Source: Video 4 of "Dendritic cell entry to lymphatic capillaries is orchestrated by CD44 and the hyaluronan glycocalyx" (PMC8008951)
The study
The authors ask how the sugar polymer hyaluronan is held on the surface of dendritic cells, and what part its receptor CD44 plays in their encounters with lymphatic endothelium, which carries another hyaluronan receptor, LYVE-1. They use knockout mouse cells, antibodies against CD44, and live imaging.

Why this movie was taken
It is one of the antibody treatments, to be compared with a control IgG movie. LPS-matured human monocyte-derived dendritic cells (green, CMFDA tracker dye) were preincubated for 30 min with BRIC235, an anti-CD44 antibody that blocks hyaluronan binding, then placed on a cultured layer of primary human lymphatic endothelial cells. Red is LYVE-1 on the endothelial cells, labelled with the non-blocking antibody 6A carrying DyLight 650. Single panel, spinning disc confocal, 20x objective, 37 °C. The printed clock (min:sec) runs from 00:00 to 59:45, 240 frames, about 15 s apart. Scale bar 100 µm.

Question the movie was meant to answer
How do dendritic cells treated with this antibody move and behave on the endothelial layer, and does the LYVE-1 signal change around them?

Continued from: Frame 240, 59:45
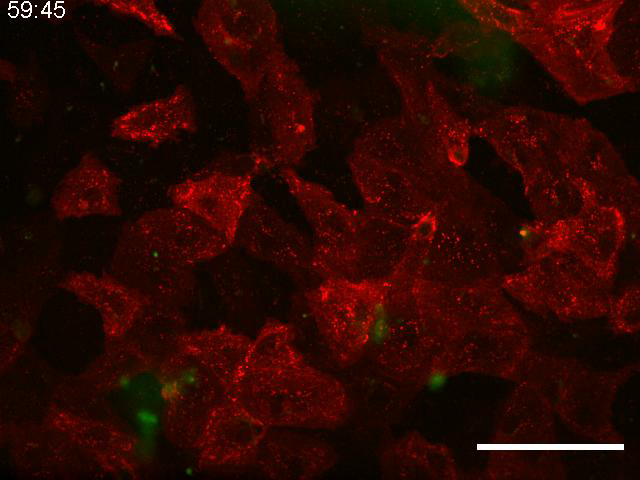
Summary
Lymphatic endothelium is the barrier that mature dendritic cells cross to enter lymph. In earlier work, hyaluronan on the dendritic cell bound endothelial LYVE-1, which gathered into a cup around the docked cell within minutes (PMC8393520). Here BRIC235 blocked CD44's hyaluronan-binding site. The treated cells began mostly compact (00:00), were changing shape and moving by 02:30, and by 08:30 some crawled at about 13 µm/min, later reaching roughly 20 µm/min. They alternated travel with pauses, often at endothelial margins, and repeatedly blurred and sharpened, probably by changing height. Others stayed: one stopped at a margin by about 05:00 and pivoted around a small spot to the end, and a cluster moved from a LYVE-1-rich cell to beside a LYVE-1-poor space. LYVE-1 formed no clear ring around any dendritic cell. It did brighten at the foothold from about 31:30, and a patch about 8 µm across appeared at the cluster by 37:15–41:00; both lasted to 59:45. Passage through the layer was never established, because a single focal plane cannot show which side a cell was on.

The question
BRIC235-treated dendritic cells crawl, reshape, pause and can remain associated with the layer, shown by travel between 00:00 and 08:30 and the foothold from 05:00 to 59:45. Gentle flow may add to some tracks, but pauses and differing directions favour crawling. LYVE-1 mostly does not change around them: travellers leave no trail, and a cell lingering for about six minutes on LYVE-1-rich endothelium (13:30 before the end, about 42:00–48:00) does not brighten it. The exceptions are the foothold and the cluster, which could be local recruitment or labelled antibody on or in the dendritic cells. The control IgG movie of the same paper looks different: several cells hold on for most of the hour, some with a bright LYVE-1 cap or patch at one side already at 00:00, and more dendritic cells are in view. Those caps are not rings either, so the missing ring alone is not the contrast. Fewer, later and smaller LYVE-1 accumulations here fit impaired docking, but this is one field per treatment, with unknown numbers of cells added, so it is not a measured reduction.

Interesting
First, the foothold cell touched its margin for over 25 minutes before LYVE-1 brightened there, whereas cups in earlier work formed within minutes. Its body shrank and recovered around this fixed point, which recalls attachment by the rear uropod (PMC8393520). Hyaluronan left on the cell, antibody coming off CD44, another adhesion molecule or uptake of label could explain the delay. The timing is clear, its cause uncertain; a hyaluronan probe and z-stacks would tell.

Second, the LYVE-1 patch at the cluster formed where a thin process already reached onto the endothelium, and it stayed when the compact body moved about 20 µm away (56:15). In the control, LYVE-1 puncta likewise remain beside a cell. The process may hold the contact, or the receptor may disperse slowly. A surface-antibody quench would separate this from uptake.

Third, endothelial LYVE-1 also changes without a visible dendritic cell: a fold appears at about 33:00, a focus brightens near the end, and the second empty loop slowly widens. Overall, the signal is slightly dimmer at the end but not measurably coarser. These local changes could be ruffling or receptor turnover, so a LYVE-1 bright spot alone is not evidence of docking. Endothelium imaged alone with the 6A Fab fragment would show the background rate.

